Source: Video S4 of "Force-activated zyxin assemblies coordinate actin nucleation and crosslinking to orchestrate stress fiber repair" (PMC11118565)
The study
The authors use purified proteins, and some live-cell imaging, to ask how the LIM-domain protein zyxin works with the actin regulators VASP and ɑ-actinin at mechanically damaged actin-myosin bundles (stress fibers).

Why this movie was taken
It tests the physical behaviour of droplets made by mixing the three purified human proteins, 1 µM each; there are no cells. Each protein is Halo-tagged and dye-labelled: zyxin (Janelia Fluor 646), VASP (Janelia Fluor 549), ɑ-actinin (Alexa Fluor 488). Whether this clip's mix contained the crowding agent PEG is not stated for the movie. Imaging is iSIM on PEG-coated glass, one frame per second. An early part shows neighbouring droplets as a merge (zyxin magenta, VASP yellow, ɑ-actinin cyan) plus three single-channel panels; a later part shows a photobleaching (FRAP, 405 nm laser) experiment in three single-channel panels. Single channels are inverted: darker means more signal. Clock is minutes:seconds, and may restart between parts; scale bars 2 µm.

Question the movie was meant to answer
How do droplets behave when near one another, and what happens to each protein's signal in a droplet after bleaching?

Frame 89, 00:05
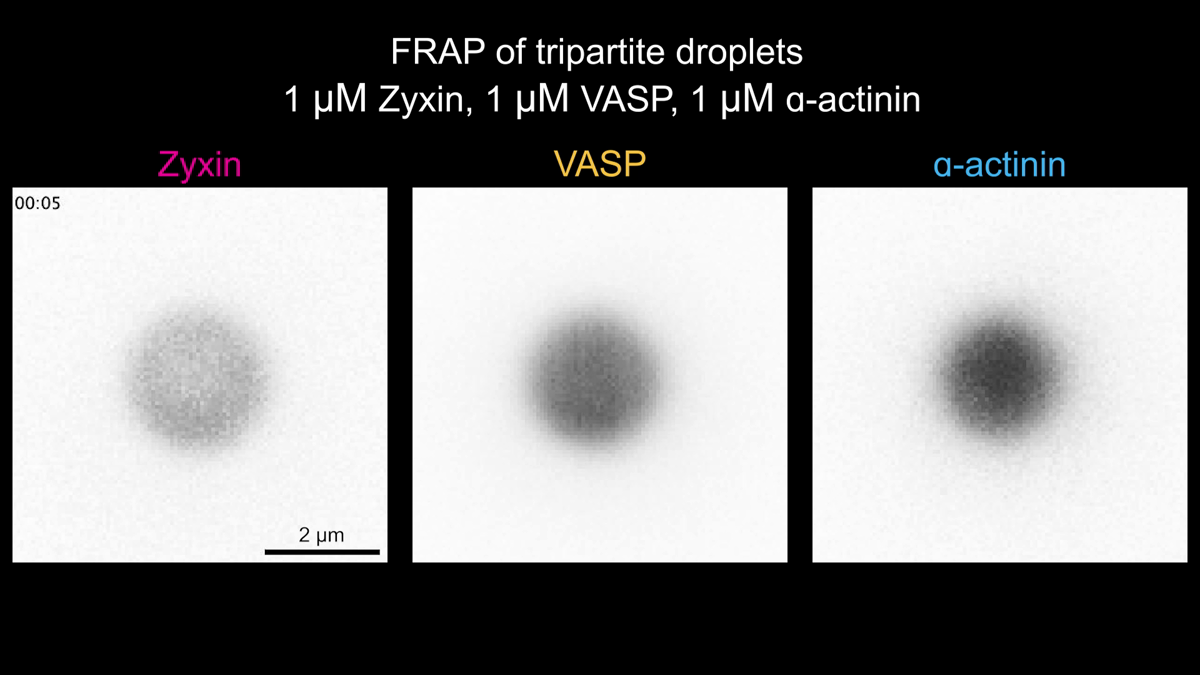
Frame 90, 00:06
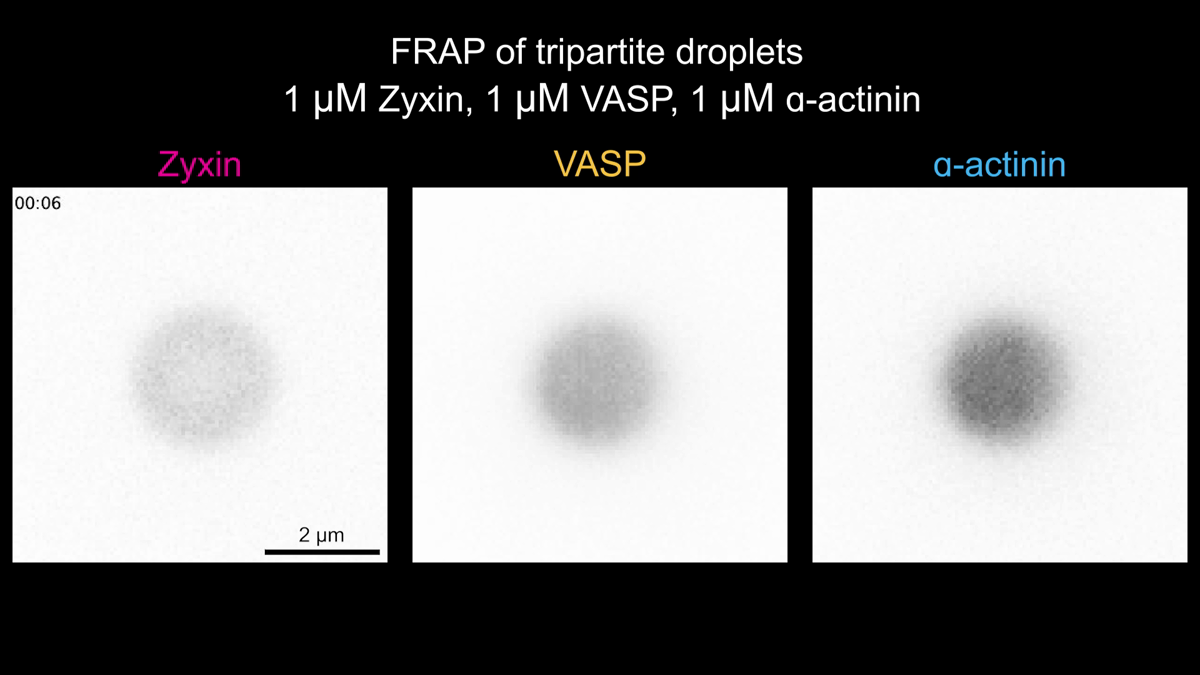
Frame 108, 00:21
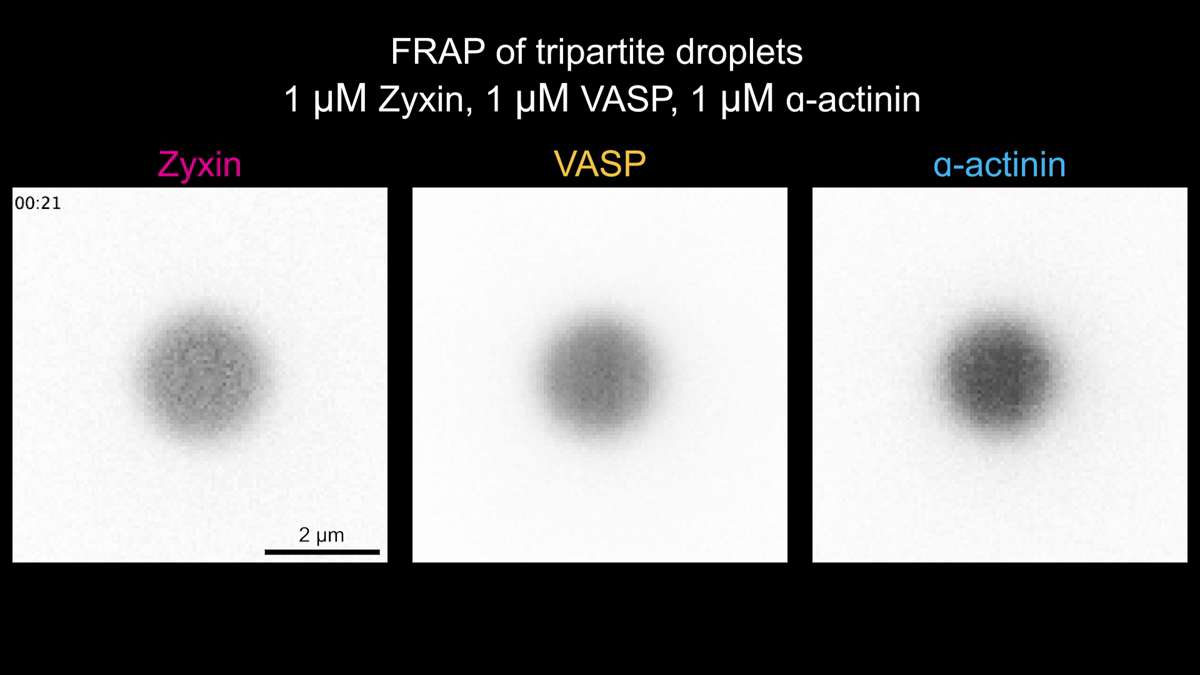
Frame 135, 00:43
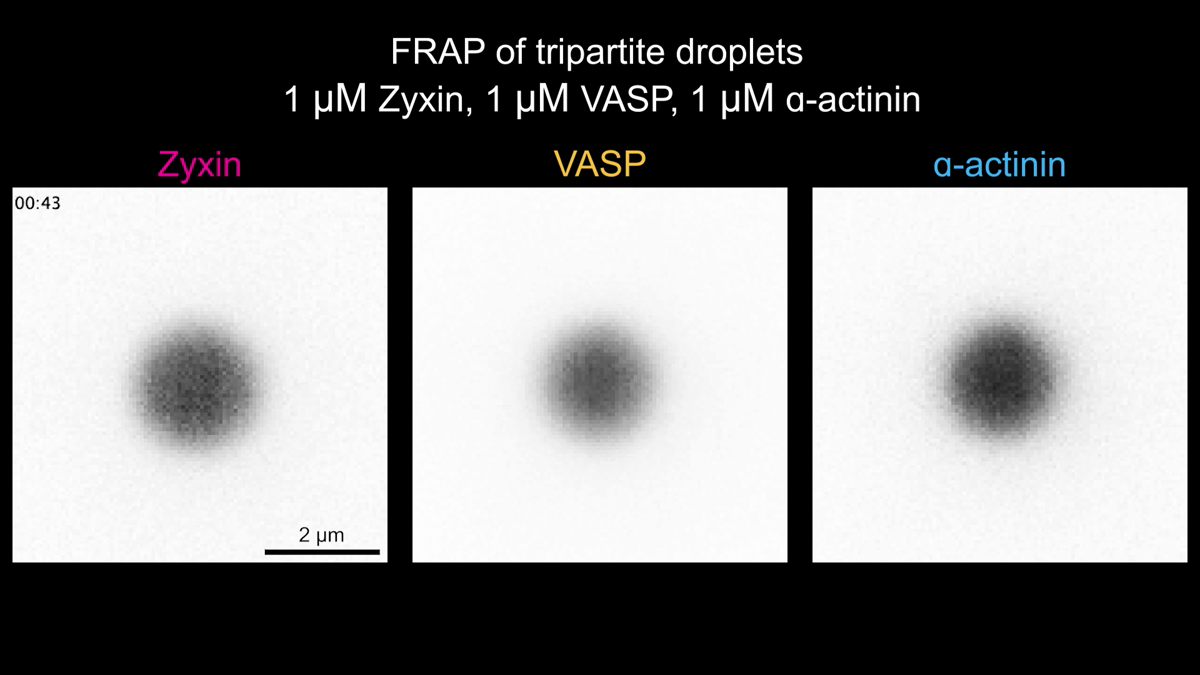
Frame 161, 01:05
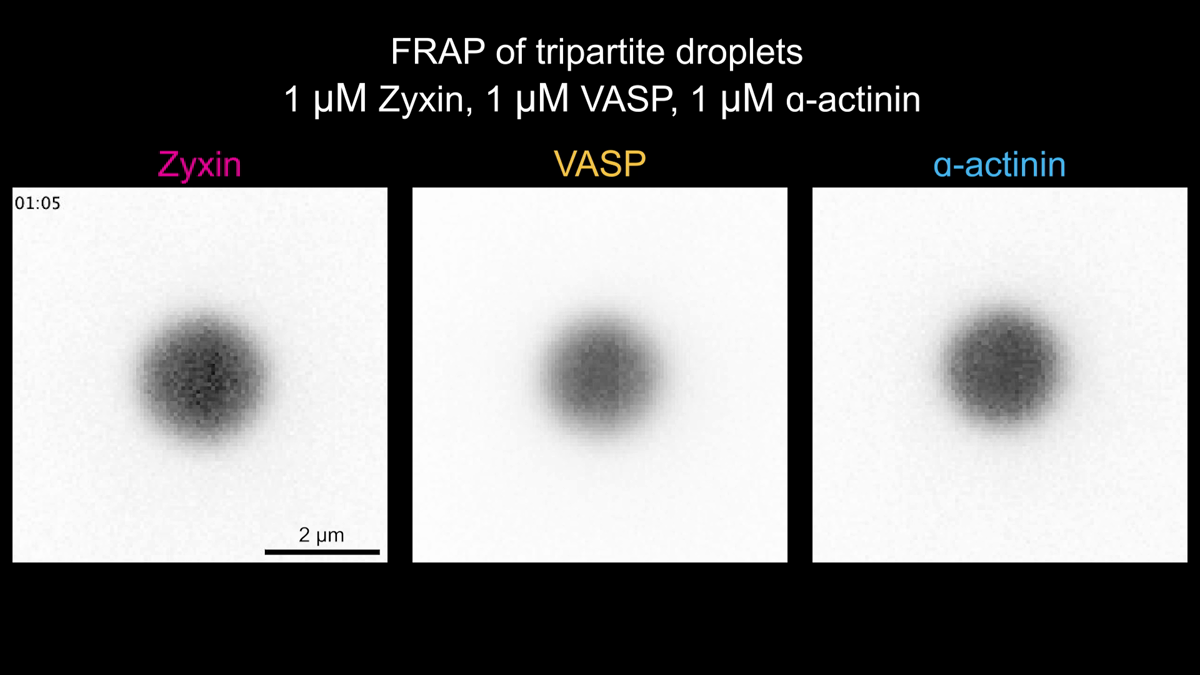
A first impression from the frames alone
Zyxin, the likely hub of the network, regains the most signal, while its two partners stall early. Frames: after bleaching, zyxin climbs from a pale disc (00:06) to near-black in the centre (01:49-01:59). VASP stays mid-grey, and α-actinin makes most of its gain by about 00:12 with little clear gain later. Established: zyxin binds both VASP (a tetramer) and α-actinin (a dimer). Inference: if zyxin were the scaffold holding the droplet together, slow turnover might be expected of it, yet it is the protein most visibly replaced. Zyxin may act as a mobile bridge within a slower population of VASP and perhaps α-actinin, so the three would not exchange as one complex. Repair activities could then be held for different times at a damage site. Different dyes, unequal bleaching, saturated zyxin and VASP baselines, unequal protein in solution and photocrosslinking could all mimic this.

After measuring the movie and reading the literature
Zyxin refills bleached droplets more than its partners
In droplets made of three stress-fibre repair proteins, bleached zyxin signal comes back more fully than VASP or alpha-actinin signal over two minutes (one droplet in the movie, a 14-droplet average in the paper's own plot), but whether this reflects the proteins or their different dyes is untested.

The tests that would settle the cause, above all swapping dyes between proteins, could not be run. What follows separates what is seen from what is inferred.

Seen: when one droplet is bleached whole, new fluorescent protein must come from solution, and zyxin regains the most. Integrated over the droplet, zyxin recovers 0.59 of its lost signal in two minutes, alpha-actinin 0.37 and VASP 0.27. The order holds at five of five aperture sizes, though the gap to alpha-actinin shrinks in small ones. Zyxin alone is still clearly rising after one minute. This is 1 of 1 droplets. Supplementary Fig. S4F plots the same order as a mean of 14 droplets, with zyxin's SD band separate from both partners from about 50 s. The text remarks only that all three recover. So the observation is in the source paper.

Several details of the first reading need correcting. Alpha-actinin levels off nearer 25-30 s than the reader's 00:12. VASP climbs at about zyxin's pace to a lower ceiling. The near-black zyxin centre overstates recovery, because profiles narrow after bleaching. As plain end/pre-bleach, alpha-actinin (0.70) is no lower than zyxin (0.65), being bleached far less. Zyxin's displayed baseline is clipped, and a true value 1.53 times higher would erase its lead over alpha-actinin in this clip. The 16-bit averages in Fig. S4F carry the ranking, not the movie alone.

Inferred: the puzzle of a mobile hub largely dissolves. At 1 uM with PEG, VASP alone makes droplets and zyxin does not, and zyxin's enrichment depends mainly on binding VASP. Zyxin resembles a client in a VASP-based droplet, and low-valency clients generally exchange faster than scaffolds. A postsynaptic condensate measured with one common dye also reports a mobile fraction for each protein. Alpha-actinin fits less neatly, since it too makes no droplets alone. That the three do not exchange as one complex is reasonable; that zyxin holds these droplets together is not well supported.

Dye is the main rival: one dye per protein and bleach depths differing 3.6-fold. An early zyxin-only bright rim, fading in about 5 s, survives a control for shared focus change and hints at entry from outside, but uneven bleaching could also make it.

One contrast may deserve a test: at focal adhesions the stable fraction is somewhat larger for zyxin than for VASP, the reverse of these droplets. Tension and actin might retain zyxin in cells. None of three other movies sampled shows droplets or FRAP, so this stays speculation.

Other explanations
1. Dye and 405 nm photochemistry set the ranking (about 30% as main cause). For: one dye per protein; bleach depths differ 3.6-fold; some far-red dyes convert to bluer species under illumination (JF646 not covered in the passages read); reversible dark states of JF646 could mimic recovery. Against: uniform dark-state return does not predict zyxin's early rim excess, though uneven bleaching could give one. Decisive test (dye swap) not available.
2. Baseline saturation in the movie (under 5%). For: zyxin and VASP cores clipped; a 1.53-fold higher true zyxin baseline would erase its lead over alpha-actinin in this clip. Against: Fig. S4F, from 16-bit acquisitions, still gives about 0.57, 0.27, 0.31 (read by eye).
3. Unequal supply from the dilute phase, or slower entry of larger oligomers (about 10%; partly merges with the favoured reading). Whole droplets were bleached, so recovery needs material from solution. No dilute-phase concentrations found.
4. 405 nm crosslinking or damage fixing VASP and alpha-actinin (about 5%; could contribute). For: 25 ms per pixel, twice; narrower profiles afterwards. Against: zyxin, bleached deepest, still exchanges; narrowing is shared by all channels.
5. Bleach correction: whole fields were histogram-matched, which could bias channels differently; fewer than 10% of droplets were bleached. Whether the movie was corrected the same way is not stated.

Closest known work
Nearest: PMC11118565 (source, opened): same experiment, same ranking plotted for 14 droplets. Left as new: only the interpretation, plus the early zyxin rim excess in one droplet.
PMC7918469 (opened passages): simulations; states that low-valency clients diffuse or exchange faster than high-valency scaffolds and cites RFP-SIM versus polySUMO. Same principle, other proteins.
PMC12141447 (opened passages): six-protein postsynaptic condensate, FRAP of each component with the same dye (Cy3) and per-protein mobile fractions. Same kind of result, with the dye control this movie lacks.
PMC6639384 (opened passages): zyxin and VASP photobleaching in focal adhesions of cells; stable fraction small for VASP, somewhat larger for zyxin, the opposite order to these droplets.
PMC3767655 (opened passages): FRAP in focal adhesions; Rho-kinase inhibition slows zyxin, not VASP.
PMC11543600 (opened passages): dye photoconversion artefacts.
PMC11009352 (opened, no FRAP match). PMC4967043 could not be opened.

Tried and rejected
Central-core intensity: rejected, clipped before bleaching and inflated by narrowing. Unsaturated flank/halo: demoted to weak support, because it gives near-zero recovery for both partners and depends on profile width; the VASP halo fit was unusable. Imaging bleaching from the unbleached droplet in the fusion clip: signal at the display ceiling (249-253), no clear loss over 12 s, so no usable dye-specific correction. Half-recovery times in a check for VASP and alpha-actinin are spoiled by smoothing across the bleach step and not used. Movies S2, S3, S6: no droplets or FRAP in sampled frames. My earlier statement that the Fig. S4F bands separate from 40 s was too early; it is about 50 s. The rim excess survives a focus control but is not taken as proof of entry from outside, since bleach shape is not excluded.

